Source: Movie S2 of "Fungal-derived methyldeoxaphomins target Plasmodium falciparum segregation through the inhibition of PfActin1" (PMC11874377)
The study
The authors isolate related natural products from the fungus Trichocladium asperum, test them against malaria parasites, look for the target of the most potent one, NPDG-F, and examine its effects on blood and liver stages.

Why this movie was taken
It belongs to the liver-stage experiments. Human HepG2 cells were infected with Plasmodium berghei sporozoites expressing luciferase and given NPDG-F from about 2 h post infection. Merosomes were imaged live at 72 h post infection. This one appears to be from the NPDG-F-treated group (inferred from the figure layout; dose not stated for this movie). Single panel, shown in cyan. The first frame looks like fluorescence and the last like transmitted light. What the cyan fluorescence reports is not stated; Hoechst DNA stain was used in the related fixed images. Whether the 60 frames are time points, focal planes or both is not stated, and no clock is printed. The caption mentions a 5 µm scale bar, but none is visible in the two frames checked.

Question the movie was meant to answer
How is the material inside a live merosome organised, and what is the state of merozoite formation?

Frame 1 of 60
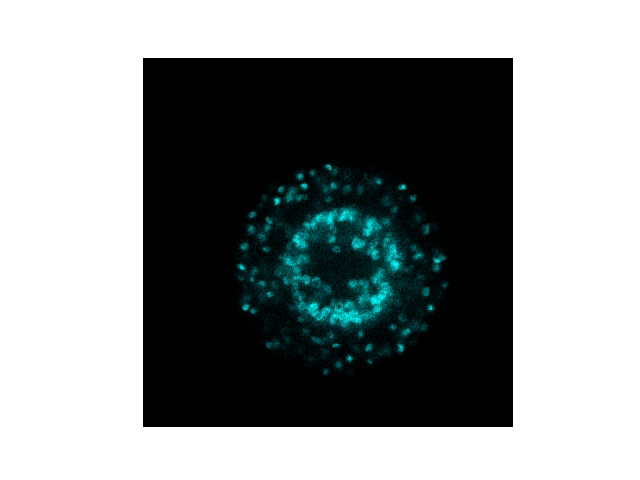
A merosome is a sac of host-cell membrane packed with malaria parasites. In a normal liver-stage infection, one sporozoite grows inside a parasitophorous vacuole into a schizont with thousands of nuclei. Its membrane then folds inward around those nuclei, and each daughter merozoite buds off with a nucleus, an apicoplast and a mitochondrion. The vacuole membrane breaks down, merozoites mix into the host cytoplasm, and merosomes carry them off to infect red cells. The experiment asks whether parasites exposed to NPDG-F from about 2 h, in what is probably a treated sample, complete this packaging by 72 h.

Here the parasite material is subdivided but unevenly arranged. Small, well-separated puncta fill the outer zone of the rounded body, as expected of individual merozoites or their nuclei. Deeper in, similar units crowd into a brighter, partly merged ring around a nearly signal-free core. If the label is DNA, which is not stated, the ring could be nuclei still clustered around residual cytoplasm or a vacuole, meaning incomplete separation. It could equally be finished merozoites packed around an internal compartment, blurred together by limited resolution. No large host nucleus is evident in this plane. Without membrane labelling or an untreated control, neither merozoite completion nor a drug effect can be judged yet.

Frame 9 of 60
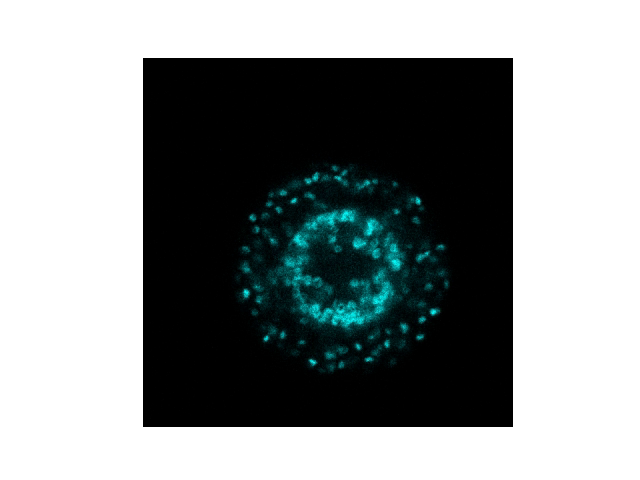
The outer parasite units are loose in fluid, while the inner ones are held in place. Over these frames the peripheral puncta keep changing position and neighbours, although the body keeps its outline, and some can be matched from one frame to the next. The crowded ring and the few units projecting into its core stay almost exactly where they were. A focus sweep would have altered both zones, so these frames most likely form a time series of one plane.

Free movement suggests the outer units are separate bodies, probably merozoites drifting in host-derived cytoplasm; whether they diffuse or are actively stirred is unclear. The inner units are probably still attached to residual schizont cytoplasm, or adhere to or are packed against an internal compartment. None visibly leaves the ring.

Several inner units have dark centres with brighter rims, which weakens my earlier reading of puncta as DNA-labelled nuclei; a cytoplasmic or peripheral label is possible. Mobility alone does not prove that the merozoites are complete.

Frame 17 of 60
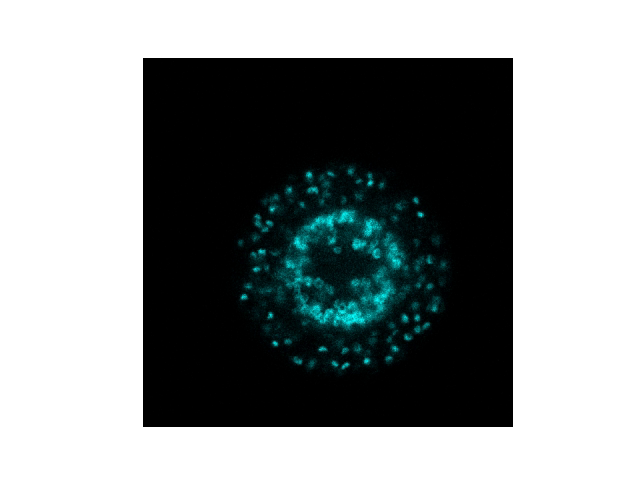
The merosome stays in the same two-part state: its outer parasite units keep mixing while the inner population stays fixed. The peripheral units reshuffle almost completely, with no consistent direction of circulation, which fits random jostling in fluid better than a steady flow. One close pair near the edge holds together for several frames before it can no longer be picked out, so some units may stick briefly or drift out of the plane.

Despite this mixing, no peripheral unit can be seen entering the dark core, and the ring gains or loses none that I can follow. A membrane or dense residual cytoplasm probably separates the two zones, though neither is labelled.

The dark-centred units in the ring persist in place, so their rims are real structure rather than noise. That would fit a cytoplasmic label excluded from the nucleus, but it does not show whether these merozoites have finished budding.

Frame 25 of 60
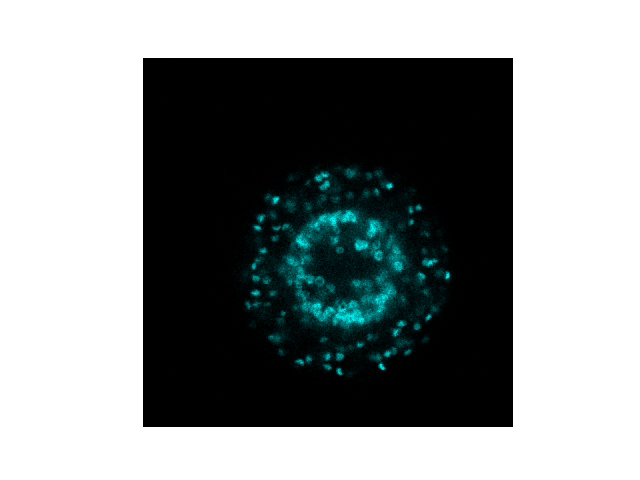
The merosome holds its two-part state: the outer parasite units keep tumbling and trading neighbours, while the inner population stays locked in place. Even single ring-shaped units projecting into the dark core keep their positions, so something is holding them, probably residual schizont cytoplasm or an internal membrane; crowding alone would not easily explain why these sparse ones stay put.

The two populations also differ in form. Many mobile units are compact, with some bean- or crescent-shaped, and their outlines vary between frames, as small asymmetric bodies would when they rotate. Several fixed units are rounder, with dark centres. This could reflect different maturity, with separated merozoites outside and less developed ones within, but orientation, focus and motion during scanning could also contribute.

A few outer units gather near the edge and stay close over the last frames, which could be brief adhesion or chance. No unit is seen leaving the merosome, and no new budding is visible.

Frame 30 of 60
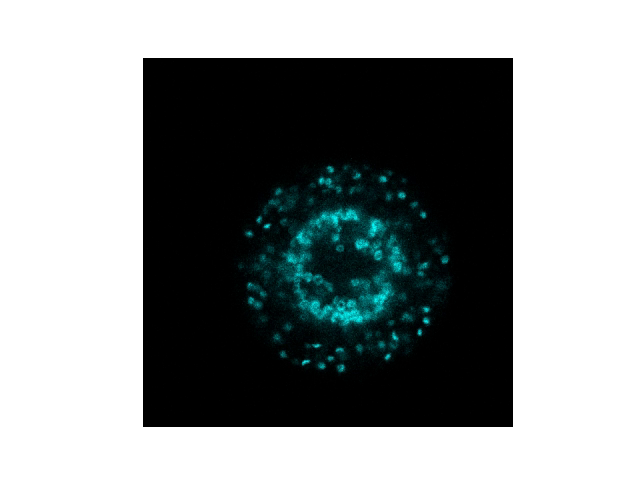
The merosome's contents stay divided into mobile outer units and fixed inner ones, but the two populations now look more alike. Several drifting outer units show a dark centre with a brighter rim at moments, and crescents elsewhere, as one type of hollow-looking body would when it tumbles through the plane. This weakens my suggestion that the outer units differ from the ring units in maturity; attachment may be the main difference.

The trio gathered near the edge spreads into a looser group, yet several units remain together in that same patch to the end, though I cannot follow each one. They may be weakly stuck or crowded there rather than fully free. One unit at the opposite edge barely shifts while its neighbours scatter, probably because it touches or sticks to the merosome membrane.

Inside, a short row of rimmed units keeps its curved arrangement, enclosing a dark pocket beside the core. In normal schizonts, nuclei line up beneath infolded membrane before merozoites bud, and this row could be such a surface, or units stuck to an internal membrane. None detaches, so budding is not shown to be progressing.

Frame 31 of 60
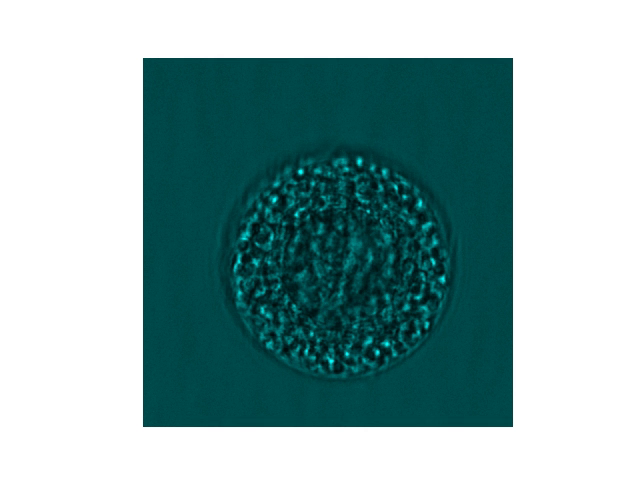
The merosome has not visibly changed state here: the view switches from fluorescence to transmitted light, probably replaying the same 30 time points, so the new texture is not a biological event. It does show what the label missed. The merosome is a detached, nearly spherical body with a smooth, continuous edge and no host cell around it, which fits an intact sac of host membrane. The labelled units reached almost to this edge, so parasite material occupies the sac out to its membrane.

The outer zone is packed with small refractile bodies and a few larger round outlines, possibly vacuoles or host vesicles. My "loose in fluid" description therefore needs softening: the mobile units probably move through crowded cytoplasm.

The centre has a coarser, lower-contrast texture, and parts of a faint curved edge separate it from the crowded zone. That edge hints at a rounded inner body or compartment, though one image cannot show whether it is a membrane or a chance line of small bodies. Merozoite completion remains unresolved.

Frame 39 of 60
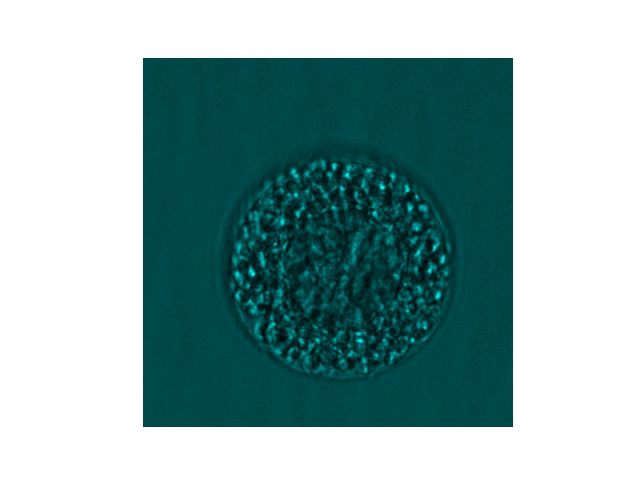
The merosome keeps its moving material in a shell around a stable, rounded inner compartment a little over half the sac's width. A thin curved line stays in the same place along parts of this border while the refractile bodies outside it rearrange from frame to frame. The sac's tiny whole-body shifts repeat those of the fluorescence series step for step, so both series show the same moments and can be compared directly: the fixed labelled ring lies just inside this line. The held units therefore belong to the inner compartment and the mobile ones to the shell around it. The line could be an internal membrane or the surface of residual schizont cytoplasm, and either could explain why outer units were never seen entering the core.

The larger round outlines do not stay put, so they are either mobile vesicles or chance arrangements of smaller bodies. Inside the compartment, some of the streaks and coarse texture flicker, probably partly because mobile units pass above and below, but much of the pattern persists. The inner material therefore seems held in place, as its labelled units are.

The outer membrane keeps its smooth outline and nothing is released. The motion shows a fluid outer cytoplasm, but not whether the merozoites are complete.

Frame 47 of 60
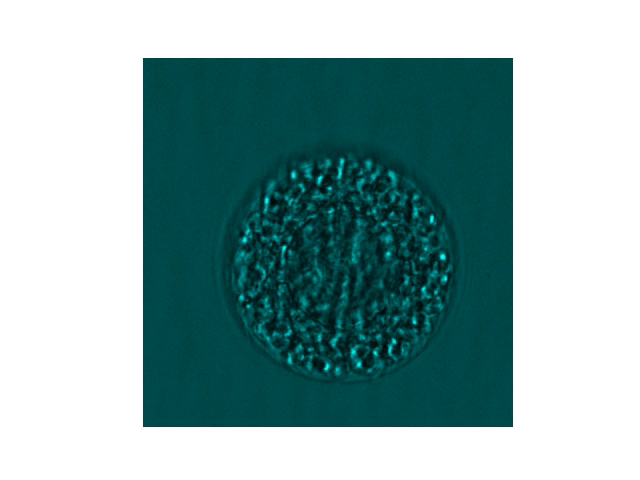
The merosome holds its arrangement, with a fluid, crowded shell surrounding an inner compartment that keeps its size and place. The compartment's edge shows up in different sections at different moments, and together these trace a nearly round border, while the refractile bodies against it rearrange almost completely. A persistent rounded surface is more likely than a chance alignment of bodies, but transmitted light cannot tell an internal membrane from the bare surface of residual schizont cytoplasm.

Inside, elongated streaks change in tilt and detail, but much of the coarse pattern stays in place while the shell outside loses its pattern within a few frames. With labelled units also fixed in this region, a cohesive mass, such as residual schizont cytoplasm with its attached units, fits better than a vacuole of free fluid. Mobile units above and below probably add the flicker.

The ring-like outlines now near the outer membrane were not there moments before, so they are probably bodies turning or drifting into the plane, not new vacuoles. No body is seen crossing the inner border or leaving the sac, and merozoite completion remains unresolved.

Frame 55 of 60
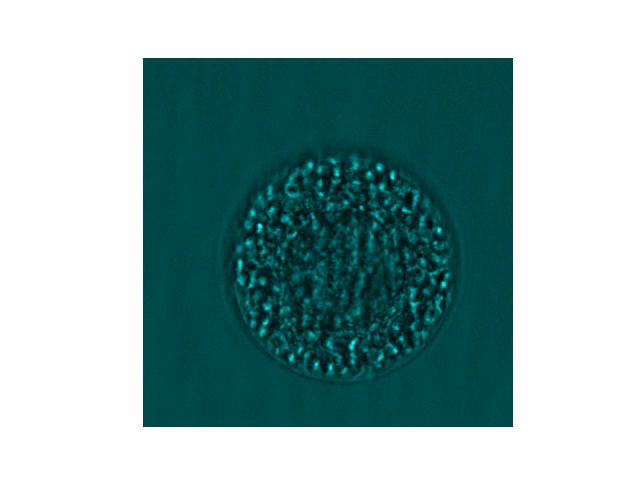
The merosome remains in the same steady state: its crowded outer cytoplasm keeps mixing around an inner compartment that neither grows, shrinks nor opens. Short stretches of the compartment's border appear on different sides in turn, always on about the same circle, while the small refractile bodies outside it, probably the mobile parasite units, lose much of their arrangement from one frame to the next.

The streaks inside vary in length and tilt from frame to frame, but the strongest keep returning to the same places. Fixed folds, strands or packed material within the compartment therefore remain likely, with passing units above or below adding the flicker.

The jostling shows no sign of slowing, so the outer cytoplasm stays fluid. In other P. berghei infections of HepG2 cells, merozoites move much more freely once the vacuole membrane has broken, and rapid movement goes with viable, infectious parasites (PMC3164640). The shell's motion fits such release, but with no frame interval passive diffusion cannot be excluded, so viability is not shown. No body crosses the inner border or leaves the sac, and whether the merozoites are complete is still open.

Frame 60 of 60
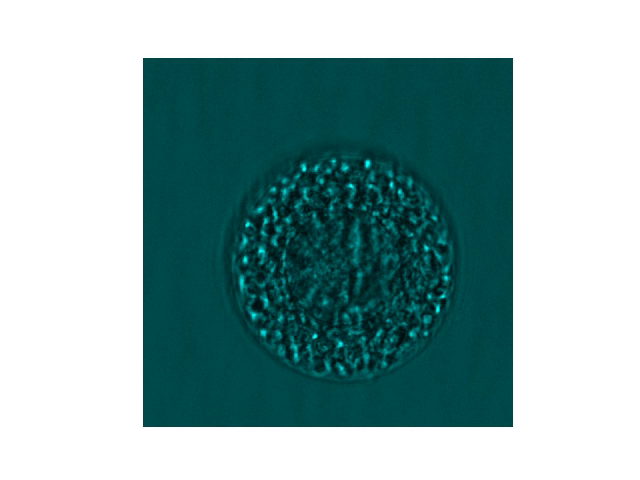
The merosome ends as it began in transmitted light, with an intact outer membrane and a fluid, crowded shell turning over around an inner compartment of constant size. At one point almost the whole rounded border of this compartment shows at once, strengthening the case for a real surface. Larger ring outlines in the shell appear and are lost within a frame or two, as expected of bodies tumbling through focus rather than stable vacuoles.

Inside the compartment, streaks near its middle again hold their places through several frames. They are far stronger than the faint bands outside the merosome, so imaging alone does not explain them, and folds, strands or packed parasite material are likely.

Overall, the movie shows two populations, mobile outer units and inner units held within a rounded compartment, probably separated merozoites and material still attached to residual cytoplasm or a membrane. No budding or release is seen, and without membrane labelling or an untreated control, neither merozoite completion nor an NPDG-F effect can be settled.

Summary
A merosome carries liver-stage merozoites inside host-derived membrane. Merozoites normally bud from a multinucleate schizont and mix with host cytoplasm once the vacuole membrane breaks down. This probably NPDG-F-treated merosome, imaged at 72 h post infection, holds two populations.

In fluorescence (frames 1–30), about 70 separate outer units are visible in the plane at any time. They change places with no consistent direction, so they are probably free bodies in fluid cytoplasm. The inner units form a crowded ring around a weakly labelled core and barely move. Units of both populations sometimes show dark centres and bright rims.

Transmitted light (frames 31–60) replays the same time points, as the sac's small shifts match step for step. It shows a smooth, intact outer edge and a crowded shell that keeps rearranging around a rounded inner compartment of constant size, a little over half the sac's width. The held ring lies just inside its border, and much of its inner texture also stays fixed, so residual schizont cytoplasm or a membrane probably holds this material together. No budding, crossing between zones or release is seen. The frame interval is not stated, so the motion has no measured speed.

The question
The movie answers partly. Organisation is fairly clear: mobile units occupy an outer shell, and fixed units form a ring just inside the border of an inner compartment with a weakly labelled core (compare frames 1 and 17; border in frames 39–60).

Merozoite formation is not settled. The separate, mobile outer units suggest that many merozoites have been released into the cytoplasm, while the held ring suggests incomplete separation or retention. In the paper's companion movie (Movie S1), captioned as strong inhibition of merozoite formation, nearly all the label sits in a held, clumped inner mass and only about three units lie well outside it. This merosome has a similar held mass but many more separate units, so its merozoite formation looks more advanced, though apparently not complete. The two movies are single examples and their doses are not stated here. The label's identity is not stated and no membrane is marked, so neither completed budding nor normal merozoites can be confirmed. With no untreated control, no feature can be attributed to NPDG-F.

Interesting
1. The fixed ring lies just inside the transmitted-light border (frames 17 and 47), so the held units line the inside of the inner compartment. I am fairly confident of the position, less so of the identity. In other P. berghei infections the vacuole membrane disintegrates entirely before and during cell detachment (PMC3164640), so residual schizont seems likelier than a surviving vacuole. Label the parasite plasma membrane (MSP1) and vacuole membrane (UIS4 or EXP1).

2. Sparse units projecting into the core stay put (frames 1 and 17), and the compartment's transmitted-light texture is also largely fixed, so crowding alone probably does not hold them. They may be tethered to residual cytoplasm. I am fairly sure they are immobile, but unsure of the cause; photobleaching a cytoplasmic reporter in one unit would test whether it is continuous with its neighbours, and electron microscopy could show the attachments.

3. Outer units mix without directed flow, which could be passive diffusion or active movement. Rapid merozoite movement after vacuole rupture has been used as a sign of viability (PMC3164640). I am confident of the mixing, not its source. Track them at a known frame rate, with and without ATP depletion or actin inhibition, and compare untreated merosomes.

